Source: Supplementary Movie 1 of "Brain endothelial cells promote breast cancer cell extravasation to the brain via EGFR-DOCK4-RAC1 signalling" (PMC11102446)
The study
The authors use MDA-MB-231/Brain cells, a brain-homing line of human triple-negative breast cancer cells, to study how cancer cells get from the blood into the brain. They test the role of DOCK4, a guanine nucleotide exchange factor that activates the small GTPase RAC1, by stable shRNA knockdown, in culture and in mice.

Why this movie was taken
It is a representative example of a confluency assay on cells growing alone in a culture dish, with no endothelial cells. Left panel: control cells with a non-silencing shRNA. Right panel: cells with DOCK4 shRNA (sh2). Both are label-free phase images from an Incucyte live-cell imager at 37 °C and 5% CO2; no fluorescent marker is shown. Cells were seeded at 20,000 per cm². There are four frames, and the printed clock runs from Day 0 to Day 3. The legend for stills from this movie gives a scale bar of 20 µm, but the cells look small against the bar here, so treat that value as unsure.

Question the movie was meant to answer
How does the area covered by cells change over the days in culture, with and without DOCK4 knockdown?

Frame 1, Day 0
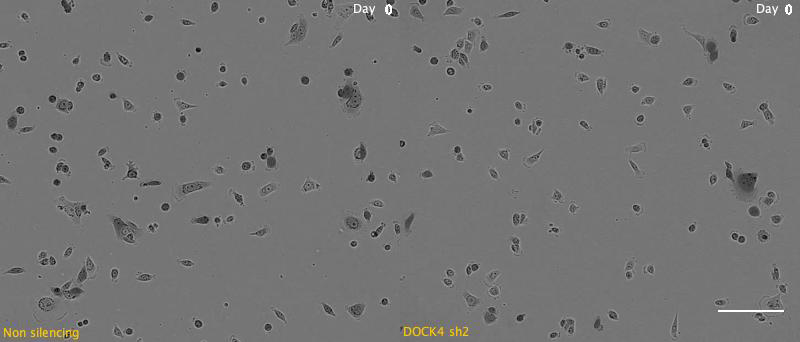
These are brain-homing triple-negative breast cancer cells that have recently settled on plastic, and most still stand alone or in twos and threes with bare dish between them. Each cell must attach, flatten and then divide. Flattening uses integrin adhesions and actin that pushes out the cell edge. RAC1 drives the broad, branched-actin form of that edge, the lamellipodium, and DOCK4 loads RAC1 with GTP, so its loss could slow crawling, spreading or growth. Spreading may be the least sensitive: in fibroblasts, cells without Rac lost lamellipodia and migrated poorly, yet still spread by filopodia (PMC3817791). Covered area combines cell number, survival and the footprint of each cell, so the assay alone cannot separate these, but it does test whether knockdown cells can fill a dish without any endothelium.

At Day 0 both populations are sparse and similarly mixed, covering roughly a tenth of the dish or less. Many cells are compact and round, probably still attaching, though some may be dividing or dying. Others have already flattened into spindles or polygons, some thin enough to show a nucleus with dark nucleoli. A few much larger cells occur in both populations, perhaps polyploid giants, which the parental line can form under stress (PMC4690326). Knockdown cells include spread ones too, so DOCK4 depletion at this level does not abolish attachment or flattening. Knockdown efficiency itself cannot be seen here.

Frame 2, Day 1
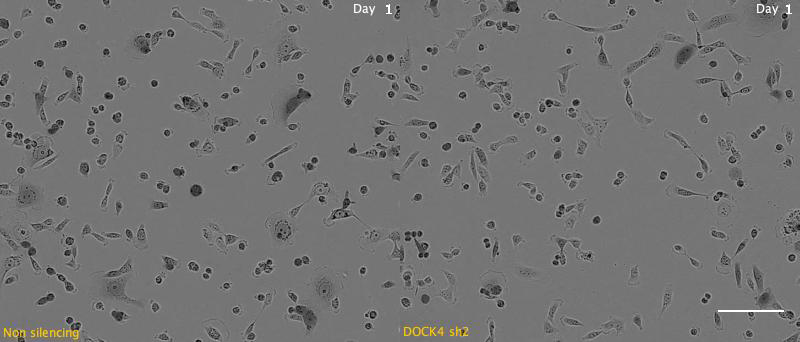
Both populations are now multiplying and spreading, so covered area roughly doubles, through more cells and perhaps larger footprints. Each field holds close to twice as many cells as at Day 0, often in touching pairs and small groups. Some round pairs are probably recent daughters. A near-doubling in one day is quick beside the 42 hours measured for a stem-like fraction of the parental line (PMC8247099), so late settling or uneven seeding may add cells, and a one-day gap hides the divisions.

Control cells have pushed out thin, fan-like edges and drawn-out tails, the polarity of crawling cells. Knockdown cells do the same: several carry a broad thin fan at one end and a tapering tail at the other, and others stretch into long spindles with fine processes. Broad fans are probably lamellipodia, which depend on Rac in fibroblasts (PMC3817791), so these cells probably keep some RAC1 activity through remaining DOCK4 or other activators. Giant cells with wide skirts occur in both populations, and a few large granular cells among the knockdown may be stressed. Many cells in both remain round after a day, so slow initial attachment is unlikely to explain them all; loose adhesion, mitosis or death may contribute. No clear knockdown deficit in coverage is visible yet.

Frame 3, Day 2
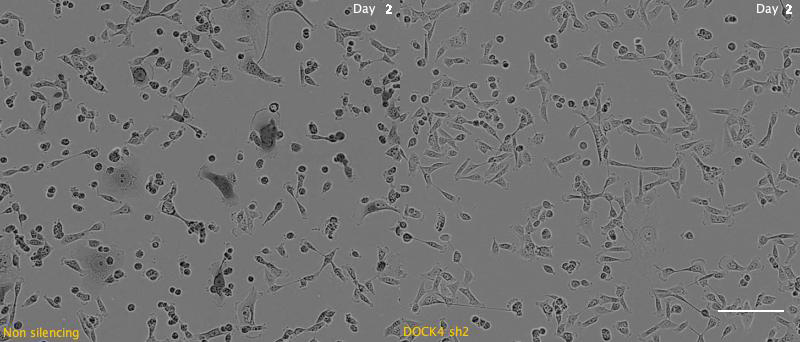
Both populations keep expanding, and the knockdown cells fill their dish about as well as the controls, each covering a little under a third of it. The knockdown field now holds many more spindles and polygons than at Day 1, touching in loose chains and patches. Single round cells and round clumps are still present but make up a smaller share than among controls. Division probably supplies most of the extra cells, while flattening of formerly round ones may enlarge the footprint.

Control cells also join into chains linked by thin processes, and giants are broadly spread there; one large elongated cell trails a very long, probably slow-retracting tail. Many controls are still round, singly or in clumps. After two days, loose adhesion, mitosis or death explains this better than late settling. The knockdown field also holds a giant, its wide skirt very faint.

Knockdown cells look paler and thinner than controls, but even their round cells have pale centres here, so a different focus probably exaggerates the flatness; the long outlines are real. In other tumour cells, RAC1 favours elongated shapes and Rho-ROCK contractility rounded ones (PMC2941746), so simple RAC1 loss would not predict more spindles. Other RAC1 activators may compensate, or the lines or fields may simply differ.

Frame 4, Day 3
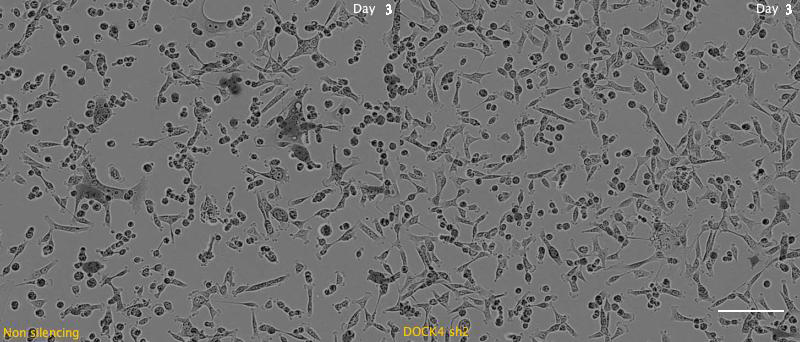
Both populations have gone on increasing and covering more dish, and the knockdown cells now fill theirs more densely than the controls, roughly half of it against two fifths. Neither is confluent, so space is probably not yet limiting most cells. Controls have clearly added cells since Day 2: spindles now crowd ground that was nearly bare, beside short rows and clumps of round cells, probably daughters that have stayed close together. Giants are still found among controls, some ragged or with small cells against them. Granular, vesicle-filled cells, perhaps stressed or dying, occur in both populations.

Round cells are now plentiful among the knockdown spindles too, singly and in clumps, and these cells look as dark as controls. The difference in shape has therefore narrowed, though the knockdown field still looks richer in spindles; a passing state, choice of field or the change of focus could all contribute.

Reduced DOCK4 thus causes no visible loss of growth or spreading on plastic. Residual DOCK4 or other RAC1 activators may suffice; VAV2, for instance, supports RAC1 activation and growth in breast cancer cells (PMC4924737). A defect at the endothelium would then be hard to blame on poor growth, though one field per line cannot exclude modest effects, nor show that the knockdown's lead is real.

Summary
Brain-homing breast cancer cells cover a dish by attaching, flattening and dividing. RAC1 drives the branched-actin lamellipodium at the cell edge and DOCK4 activates RAC1, so its loss could slow crawling, spreading or growth, although fibroblasts without Rac can still spread by filopodia (PMC3817791). At Day 0 both populations were sparse mixtures of compact round cells and flattened spindles or polygons. By Day 1 both held nearly twice as many cells, with pairs, small groups, and fan-edged, tailed cells in control and knockdown alike. At Day 2 knockdown cells had formed many spindles in loose chains, while more controls stayed round. By Day 3 both had become much denser, the knockdown more so, and round cells were common in each, but bare dish remained between them. Division probably supplied most of the increase, although the one-day gaps hide individual mitoses. Knockdown cells therefore kept the machinery to attach, protrude and accumulate, perhaps through residual DOCK4 or other RAC1 activators. Knockdown efficiency and RAC1 activity are not visible.

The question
Covered area rises from Day 0 to Day 3 in both populations, and neither becomes confluent. By rough segmentation, which includes the halo around each cell, controls cover about 9, 18, 28 and 42% of the field on successive days and knockdown cells about 8, 16, 29 and 52%. Knockdown cells thus show no deficit: they start level or slightly behind, match controls at Day 2 and lead at Day 3. The movie answers the question partly. The rise is clear, but equality or a knockdown advantage rests on one field per line and one hairpin, and cells cannot be matched from day to day. Area also mixes cell number with footprint, and the knockdown's Day 2 value is less certain because focus differs there. Measured confluence across replicate wells is needed. In the paper's companion movie of cells placed on a cell layer, the labelled knockdown cells stay round for five hours while most controls flatten. The contrast with plastic suggests that any defect depends on the surface, though that movie shows only a few cells.

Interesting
First, very large, broadly spread cells recur among controls through Day 3. Knockdown cells have them at Days 0 and 1 and at least one, faint, at Day 2; they are less obvious at Day 3. They may be polyploid, and DOCK4 loss might affect their persistence; dilution, field choice or focus is equally plausible. Confidence in the giants is high, in the difference low. DNA-content measurement and lineage tracking over many fields would test it.

Second, knockdown cells look more elongated and less often round than controls at Day 2, less so at Day 3. This could reflect altered adhesion or RAC1-Rho balance, or a passing difference in state, but their pale, flat look at Day 2 is probably partly focus, since round cells pale as well. Confidence is low. Shape scoring at matched focus, RAC1 and RhoA activity assays and DOCK4 rescue would help.

Third, round cells persist in both populations to Day 3, often clustered. They could be mitotic, loosely attached or dying, or rounded cells that remain viable. Their presence is certain, their state unknown. Phospho-histone H3, caspase reporters and imaging every few minutes would separate these.

